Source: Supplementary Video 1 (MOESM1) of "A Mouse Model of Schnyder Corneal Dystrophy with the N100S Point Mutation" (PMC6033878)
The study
The authors use CRISPR/Cas9 to make mice carrying the Ubiad1 N100S mutation, equivalent to human UBIAD1 N102S, a common cause of Schnyder corneal dystrophy, and compare the corneas of wild-type, heterozygous and homozygous animals.

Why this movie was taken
It is the wild-type (Ubiad1 WT/WT) member of a set of three, one per genotype. The cornea of a living, anaesthetised 6-month-old mouse is scanned with a Heidelberg HRT-II Rostock Cornea Module. No dye or fluorescent marker is described for this imaging; grey level is reflected or scattered light, brighter where tissue scatters more. Single panel. The frames are a series in depth, not a time-lapse: the scan runs along the z-axis from superficial epithelium, through stroma, to endothelium, with images collected at 2 µm increments. Whether each of the 53 frames is exactly one step is not stated. No scale bar or clock is visible in the first and last frames.

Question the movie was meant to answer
What does each layer of a wild-type cornea look like by in vivo confocal microscopy, and are any reflective deposits present, and at what depth?

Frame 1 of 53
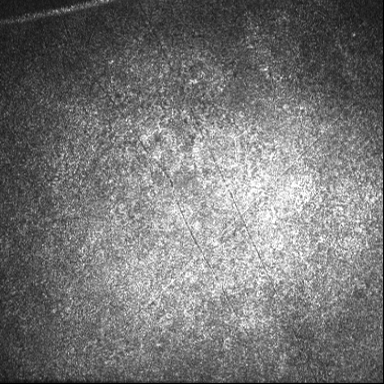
The mouse cornea stays clear through the joint work of three tissues: a stratified epithelium that renews itself and seals the surface, a collagen stroma whose fine, evenly spaced fibrils scatter little light and are maintained by keratocytes, and a single-layered endothelium that pumps fluid out so the stroma does not swell. UBIAD1 makes the vitamin K2 form MK-4. In other work it also binds HMG-CoA reductase when sterols are high and slows that enzyme's degradation, until geranylgeranyl pyrophosphate releases it. The N100S protein resists release, so reductase builds up and sterols accumulate in the cornea (PMC6402834). This animal carries only normal Ubiad1, so its cornea sets the baseline: how much each layer scatters, and whether any reflective deposits occur. Later frames will go deeper into the tissue, not forward in time.

The scan begins at or near the outermost epithelium, where the tear film and flattened surface cells probably give the diffuse, grainy scatter, strongest where the cornea best meets the focal plane. No cell borders, nuclei or keratocytes can be resolved, so the exact layer is uncertain. The thin, straight dark lines are not obviously cellular; they may be pressure folds or marks on the contact cap. The scattered brighter specks are too small and sparse to be called deposits.

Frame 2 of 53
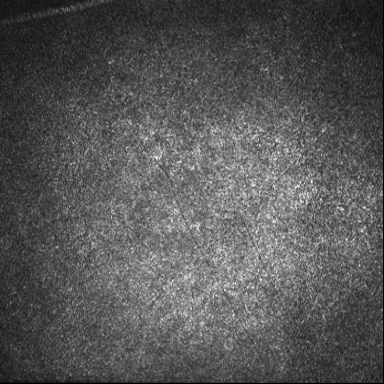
The focal plane is probably leaving the strongly reflecting surface and entering, or nearing, the clearer epithelium beneath. Scatter falls across the whole field, most in the part that was brightest, while the grain stays similar. A drop like this fits passage from an interface, where refractive index jumps between gel or tear film and surface cells, toward cells with a more uniform interior. In other work, mouse corneal epithelial cells hold abundant soluble enzymes such as ALDH3A1, thought to help keep their cytoplasm transparent. An automatic change in detector gain could also contribute to the dimming.

The straight dark lines keep their places but become fainter and more broken, so they probably belong to a shallow plane, which suits surface folds or marks on the contact cap better than nerves deeper in the epithelium. No cell borders or nuclei can be made out yet, and no reflective deposit has come into focus.

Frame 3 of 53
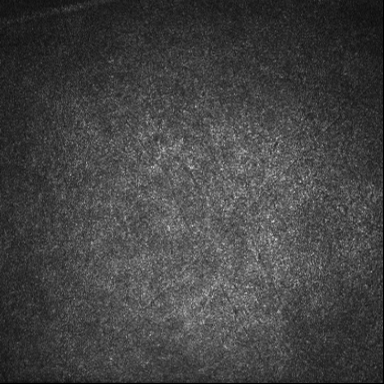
The surface cells still seem to contribute to this optical section, but less than before, as the plane probably moves into the outer epithelium. Scatter drops again across the field with no new structure appearing, and the dark lines survive only as short, faint fragments, which supports a shallow origin for them. If each frame is one 2 µm step, the focus has moved only about 4 µm since the start, roughly the thickness of one or two flattened squamous cells, and the section is itself several micrometres thick. Tear film, surface cells and the cells beneath would therefore still blend together.

In other work, these outermost cells carry mucin-coated microplicae that hold the tear film and tight junctions that seal the barrier; neither is resolved here. The dimming is broad enough that detector gain could still explain part of it. No cell borders, nuclei or reflective deposits can be identified.

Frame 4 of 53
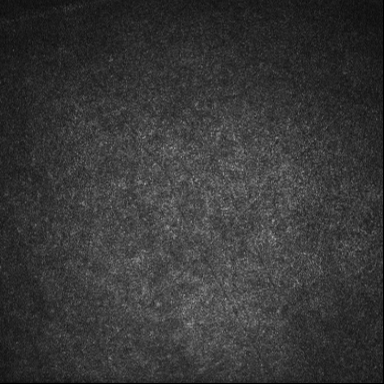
The outer epithelium still returns less light as the focal plane probably moves further from the surface reflection: scatter falls modestly again across the field, and no new layer comes into view. At a nominal depth of about 6 µm, if each frame is one step, the plane would still lie among squamous cells, since the mouse epithelium is some 40–50 µm thick in other work. Those cells are thin, overlapping plates, so one optical section probably averages several of them, which could be why neither borders nor nuclei stand out.

The grain now looks slightly softer and patchier, but the patches are too irregular to be called cells and may be speckle. A few faint dark streaks persist, so the earlier shallow-origin reading holds only loosely; out-of-focus light from surface folds or the cap could carry them to this depth. No discrete reflective deposit is visible in this wild-type epithelium so far.

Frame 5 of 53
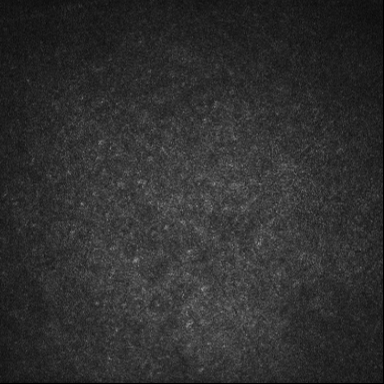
The outer epithelium may be starting to show cellular texture as the plane leaves the surface. Overall scatter falls slightly again, and the fine grain gives way to a softer mottle with a scatter of small, blurred brighter spots. If this is the module's usual 400 µm field, the spots are roughly 4–6 µm across, which would suit nuclei or dense cytoplasm of squamous cells. In other confocal work, superficial corneal cells often show reflective nuclei, probably because chromatin condenses as they near shedding. A few spots sit within darker surrounds, as a nucleus in a cell might, but no continuous borders confirm this, and speckle could produce some of them.

The dark streaks are now almost gone, which strengthens the reading that they came from surface folds or the cap. The spots are faint and poorly defined, so they are not evidence of reflective deposits in this wild-type epithelium.

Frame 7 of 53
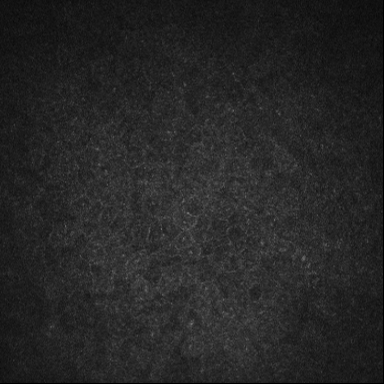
The focal plane has probably reached the transition from squamous cells to upper wing cells, where borders now scatter more than cell interiors. Thin, broken bright lines form arcs and a few partial polygons around darker interiors, most clearly near the middle of the field. If the field is 400 µm wide, these outlines span roughly 12–20 µm, a plausible size for such cells, and the nominal depth of about 12 µm also fits. The borders probably reflect because folded, desmosome-rich membranes of neighbouring cells meet there, while the protein-rich cytoplasm between them is optically even.

About half of the blurred spots seen two sections higher are still in place, far more than chance would give, and a few now sit near the centre of an outline. This supports nuclei over speckle for those spots, although neighbouring sections overlap in depth; the lost ones may have belonged to thinner cells above. Most outlines are incomplete, so the layer assignment stays tentative. The remaining bright points are small and isolated, and no crystalline or clustered deposit appears in this wild-type epithelium.

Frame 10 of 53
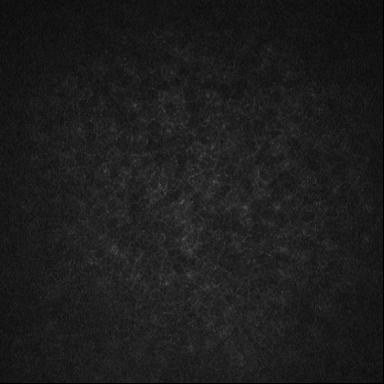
The scan is probably now among wing cells, the middle layers of the epithelium, which are built to pass light with little loss. Borders sharpen over the first two steps into more complete outlines around dark interiors, then thin to faint arcs as overall scatter falls. The outlines still span roughly 12–18 µm if the field is 400 µm wide, so the smaller, tightly packed basal cells have probably not been reached. A few dark-centred cells keep their place through two neighbouring sections, which supports real cells rather than speckle, although section thickness also blurs one step into the next.

The scatter is now patchier, with hazy clusters between darker groups of cells. This could reflect uneven cell layers crossing the focal plane, or differences in cytoplasm between cells. The haze is soft and weak, unlike crystalline material, so this wild-type epithelium still shows no reflective deposits to a nominal 18 µm. No nerve fibre or stromal cell is visible.

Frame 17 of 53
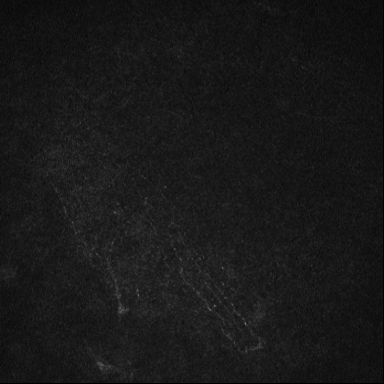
The focal plane has probably crossed the basal epithelium and reached the sensory nerves at its base. Wing-cell outlines fade, an almost featureless dark zone follows, and thin, beaded, nearly parallel fibres then emerge, as expected of the subbasal plexus. In other work, these trigeminal axons sense touch, cold and injury and support the epithelium; their beads are varicosities rich in mitochondria and vesicles.

Several fibres converge on or end at brighter, wedge-shaped bodies, which appear first. These may be sites where stromal nerves pierce the basement membrane and branch into leashes, though a dendritic cell or keratocyte is possible. The fibres lengthen away from them with depth, showing an oblique cut through the layer, not growth.

The nominal 32 µm suits this level, but two successive sections look nearly alike, so steps may be uneven. The bright points mostly follow the fibres, so varicosities explain them better than deposits.

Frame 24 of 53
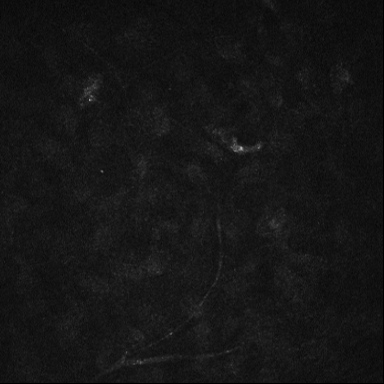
The scan has passed from the epithelium into the anterior stroma, where keratocytes maintain the collagen and larger nerves supply the plexus above. The parallel beaded fibres disappear within about two steps, and soft patches spread across a dark matrix. These are about 15–25 µm wide if the field is 400 µm, so they are probably keratocyte nuclei or cell bodies. The quiet background fits evenly spaced fibrils.

A smoother stromal nerve then comes into focus and forks. A thin branch can be followed, section by section, from the fork up to the wedge where one group of beaded fibres ended. A thicker branch runs from the same fork toward the short bright bar where the other group converged, and its thin far end reaches focus close to the bar. Both bodies are therefore probably sites where this nerve pierces toward the epithelium, so one trunk may supply both groups. A third, longer branch appears last. The apparent lengthening shows oblique nerves meeting the plane, not growth.

At least six brighter bodies, lobed, curved, elongated or granular, also come into focus at different depths; several fade again within three to five sections. They may be resident macrophages or dendritic cells, or reflective keratocytes. They are not clearly crystalline, so they are weak evidence for deposits; one persistent bright point remains unexplained.

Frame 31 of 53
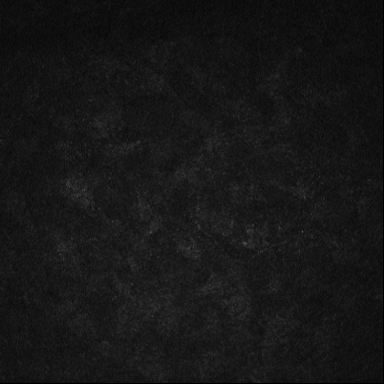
The scan moves deeper into the stroma, where thin nerve branches give way to faintly reflecting keratocytes in transparent collagen. The long branch fades first near the fork, while its continuation sharpens and joins fine, beaded twigs before all of them leave focus. This branch therefore dips away from the fork, unlike the separate thin branch that rose to the wedge, so one trunk seems to feed both the epithelium above and finer twigs at or below its own level. Tilt of the section may contribute. The whole nerve pattern shifts sideways together by nearly 50 µm in a single step, as the living eye probably moves, so the tissue above and below this step is not exactly the same column. Another thin, curved fibre crosses the last three sections, so sparse innervation continues here.

The curved and granular bodies fade within a few sections, and a new granular one comes into focus at a nominal 54–56 µm. Their brief visibility fits flat or compact cells, perhaps reflective keratocytes or macrophages. Keratocyte patches remain hazy, and the unexplained bright point is gone. No crystalline or clustered deposits are seen, and the endothelium has not been reached.

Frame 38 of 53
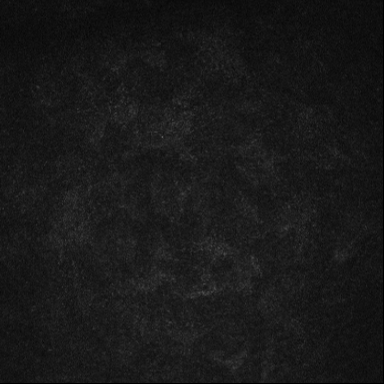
Keratocytes lying between the collagen lamellae are probably now the main source of scatter, as the scan continues through stroma with few nerves. The thin curved fibre and the granular body beside it fade within a step or so. A faint oblique strand spans only the next two sections; it may be a last fine nerve branch or a keratocyte process.

Soft patches then change almost completely over two steps and briefly brighten, some linking into broad arcs around dark areas. In other work, keratocytes are thin, flat cells whose processes join through gap junctions, so an uneven sheet of them could look like this. Undulating lamellae or eye movement could also contribute. The brightest patch is granular but dims by the next section, so a reflective cell is likelier than a deposit. A short streak then persists through three sections, its identity unclear.

Dark collagen still dominates, as expected of clear wild-type stroma. No crystalline cluster or endothelial mosaic is visible to a nominal 74 µm.

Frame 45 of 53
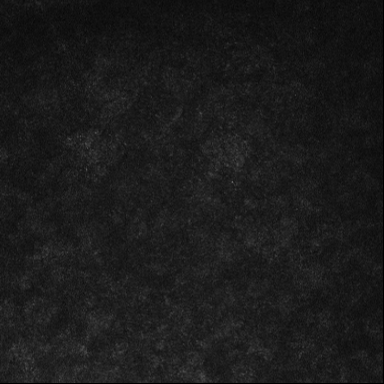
The scan is probably in the mid to posterior stroma, where a few keratocytes scatter strongly within otherwise clear collagen. The short streak is lost in the first step, so it was a thin structure. Several angular bodies then come and go: one sharpens over two sections into a granular, bright form about 35–40 µm across (assuming a 400 µm field) and is gone two steps later. A granular patch next brightens and fades within three sections, while a nearby triangular body with faint arms suits a flattened, branching keratocyte. Macrophages remain possible.

By the last section, a finer, more even mottle spreads across the field and is strongest toward one edge. It may come from more closely spaced posterior keratocytes, or from haze as a tilted or curved section nears the posterior surface; no endothelial mosaic is resolved at a nominal 88 µm. No nerve is clearly identifiable. One tiny bright point spans two sections, but no crystalline cluster forms, so this wild-type stroma still lacks convincing deposits.

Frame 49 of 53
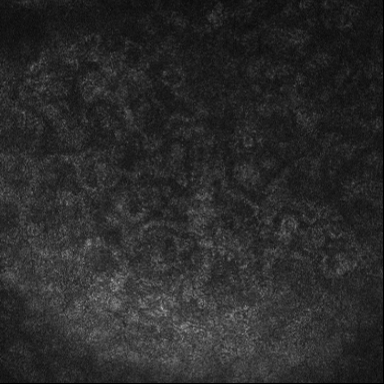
The focal plane is probably nearing the back of the cornea, where Descemet's membrane and the endothelium separate stroma from aqueous humor. Scatter barely changes in the first step, then builds from one edge and spreads inward, fastest in the last two steps. This favours my earlier reading of a tilted or curved section approaching the posterior surface over closely spaced keratocytes alone, though gain could contribute. Outside the bright band a dark margin appears, perhaps where the plane has crossed into optically empty aqueous, though uneven illumination could also darken it.

Elsewhere, patches, arcs and small rings suggest posterior keratocytes are still in section. One ring, roughly 15–20 µm across if the field is 400 µm, sharpens in place over three sections, so it is probably a real cell or nuclear outline. A granular cluster peaks, then fades, which suits a reflective cell better than a deposit. The nominal 96 µm fits a mouse cornea's posterior region, but no hexagonal endothelial mosaic or crystalline deposit is resolved.

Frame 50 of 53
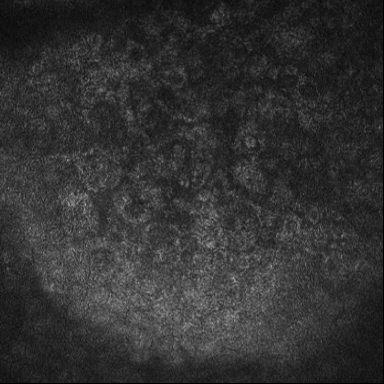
The posterior cornea is probably being cut more obliquely across its boundary, where Descemet's membrane and the endothelium meet the aqueous. The bright band brightens and moves inward, and its outer margin becomes sharper while the dark zone beyond it widens. This strengthens the reading that the dark zone lies past a curved posterior surface, because simple vignetting should not advance with depth, although eye movement could shift the edge.

The band has a fine, even grain with a few short dark lines. Endothelial borders typically look dark in other confocal work, but these lines do not close into hexagons, so the endothelial sheet that pumps fluid from the stroma is still unproven.

Further inward, keratocyte-like patches and arcs become clearer. One small ring tightens into a brighter spot, probably a nucleus or compact cell, while the larger ring blurs. The granular cluster near the edge fades, and no crystalline deposit appears at a nominal 98 µm.

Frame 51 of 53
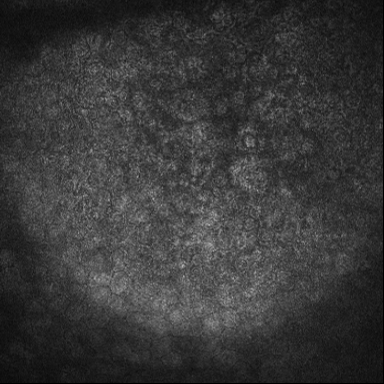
The endothelium, the single-cell sheet that pumps fluid out of the stroma, is probably starting to enter the section along the sloping posterior boundary. The bright band's outer margin moves further inward and, just inside it, a few rounded, pale bodies with thin dark edges appear, roughly 17–20 µm across if the field is 400 µm. That size is plausible for mouse endothelial cells, and dark borders suit their junctions, but too few join to prove a hexagonal mosaic.

Faint rounded patches also lie in the dim zone beyond, so my reading of it as optically empty aqueous was too simple; weakly lit or partly out-of-focus endothelium may still contribute there.

Further inward, many keratocyte-like patches and arcs give way to finer, more even grain, perhaps Descemet's membrane and deepest stroma. The compact bright cell or nucleus and the granular patch beside it persist, without looking crystalline. No convincing deposit is visible at a nominal 100 µm.

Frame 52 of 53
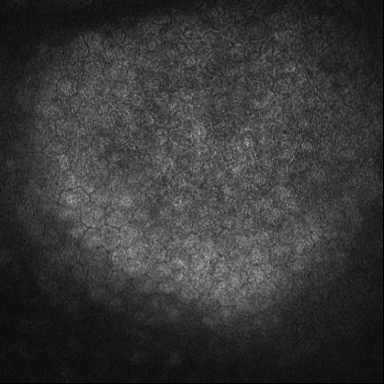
The endothelium is now in section as a continuous sheet: pale, mostly five- to six-sided cells fit together along thin dark borders where earlier there were only isolated rounded bodies. This confirms the tentative endothelial reading. The cells are roughly 18–22 µm across if the field is 400 µm, which suits mouse endothelium. Their bodies probably reflect at the smooth face against the aqueous, while the junctional margins deflect light away. In other work, these leaky junctions let fluid into the stroma, and Na⁺/K⁺-ATPase and bicarbonate transport drive it back out.

The sheet's outer margin again moves inward, with dimmer cells fading into darkness, so most of the dark zone is probably aqueous. Toward the centre, fine grain persists where the curved section likely still cuts Descemet's membrane or deepest stroma.

The compact bright cell shrinks to a faint remnant and its granular neighbour largely disappears, so neither looks like a lasting deposit. The resolved endothelial patch shows no obvious gaps, dark guttae-like spots or crystals at a nominal 102 µm.

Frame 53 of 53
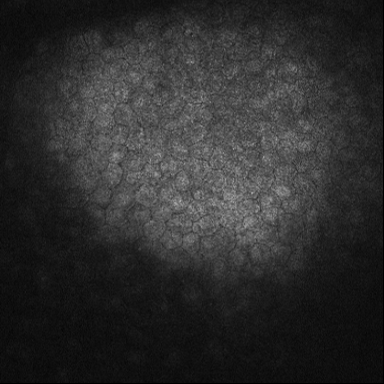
The endothelium now spans most of the lit section, as the plane passes through Descemet's membrane over a wider area. Dark-bordered cells replace much of the central grain, supporting its reading as the layer just in front; a grainy patch remains where the section probably has not fully crossed. Most cells are still about 18–22 µm across if the field is 400 µm, which fits in vivo counts of about 2,300 cells/mm² in 8-month-old mice (PMC5630165). One or two are nearer 12 µm. Some loss-related variation is possible, since endothelial density falls with age in that study, but oblique sectioning could produce small outlines too.

The sheet's lower margin retreats roughly 50 µm in one step, about twice as far as in the step before, and its side margins also close in by about 25–45 µm as aqueous takes their place. The patch is thus closing on its deepest point from several sides. A naturally domed cornea would clear at its apex first, and simple tilt would sweep across from one side, so a cup-shaped indentation by the contact cap is likelier, perhaps with some curvature of the focal surface.

No gaps, guttae-like spots or crystals appear. Across the scan, this wild-type cornea shows cells, nerves and clear stroma, but no convincing deposits.

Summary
The wild-type cornea stays clear because a sealing epithelium, ordered collagen maintained by keratocytes, and a fluid-pumping endothelium work together. The movie maps these layers in depth at essentially one age, so differences between frames are anatomy, not change over time. Depths are nominal, assuming 2 µm per frame.

The scan starts in grainy surface scatter (frame 1, 0 µm), which fades within squamous cells (frame 5, 8 µm). Wing-cell-like outlines appear around frames 7–10 (12–18 µm), a few with a central spot that is probably a nucleus. Beaded subbasal axons are in focus by frame 17 (32 µm), after a dark zone that is probably basal epithelium. By frame 24 (46 µm) the anterior stroma holds a forking nerve, hazy keratocytes and several bright bodies in dark collagen. The eye shifts sideways by nearly 50 µm between frames 26 and 27. Nerves then become sparse, and keratocyte-like patches dominate to about frame 49 (96 µm). Endothelial cells first appear singly in frame 51 (100 µm), then form a continuous dark-bordered sheet in frames 52–53 (102–104 µm). The sheet's lit patch closes in from several sides, so the cornea is probably indented by the contact cap.

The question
The movie answers this partly. It shows superficial epithelium as diffuse grain (1–5), wing cells as faint bright outlines (7–10), subbasal nerves as beaded fibres (17), stroma as dark matrix with hazy keratocytes and sparse nerves (24–49), and endothelium as pale cells with dark borders (52–53). Basal cells and Descemet's membrane are not clearly resolved.

No convincing reflective deposits appear at any depth. The companion homozygous scan shows what could have been seen: about 90–145 sharp bright points per section in the deep epithelium just above the nerves (its frames 10–14), against 1–10 at the matching level here (frames 11–15). The brighter stromal bodies, such as those in frame 24, fade within several sections and look more like cells; similar bodies occur just under the homozygous epithelium too. Isolated bright points remain unexplained. One field in one eye per genotype cannot exclude deposits elsewhere, and reflectance cannot identify lipid.

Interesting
One stromal trunk probably supplies two groups of subbasal axons. From a single fork (frames 22–24), one thin branch can be traced up to the wedge where one group ends, and a thicker branch reaches toward the short bar where the other group converges (frames 15–21). A third branch dips deeper into beaded stromal twigs (frames 24–28). Confidence is moderate for the first link and lower for the second. Cleared whole-mount βIII-tubulin tracing would test it.

Bright lobed, curved or granular bodies cluster in the anterior stroma (at least six in frames 18–26). They could be resident macrophages or dendritic cells, or reflective keratocytes. Their presence is clear, but their identity is uncertain. Imaging a CX3CR1-GFP mouse, then staining the same region for CD45, keratocan and βIII-tubulin, would separate these.

Most endothelial cells are about 18–22 µm across and one or two are near 12 µm, if the field is 400 µm (frame 53). In other work, mouse endothelial density falls from about 3,700 to 2,300 cells/mm² between 2 and 8 months (PMC5630165), so uneven spreading after cell loss is possible. Confidence is low, because the cut is oblique. ZO-1-stained flat mounts at several ages would test it.

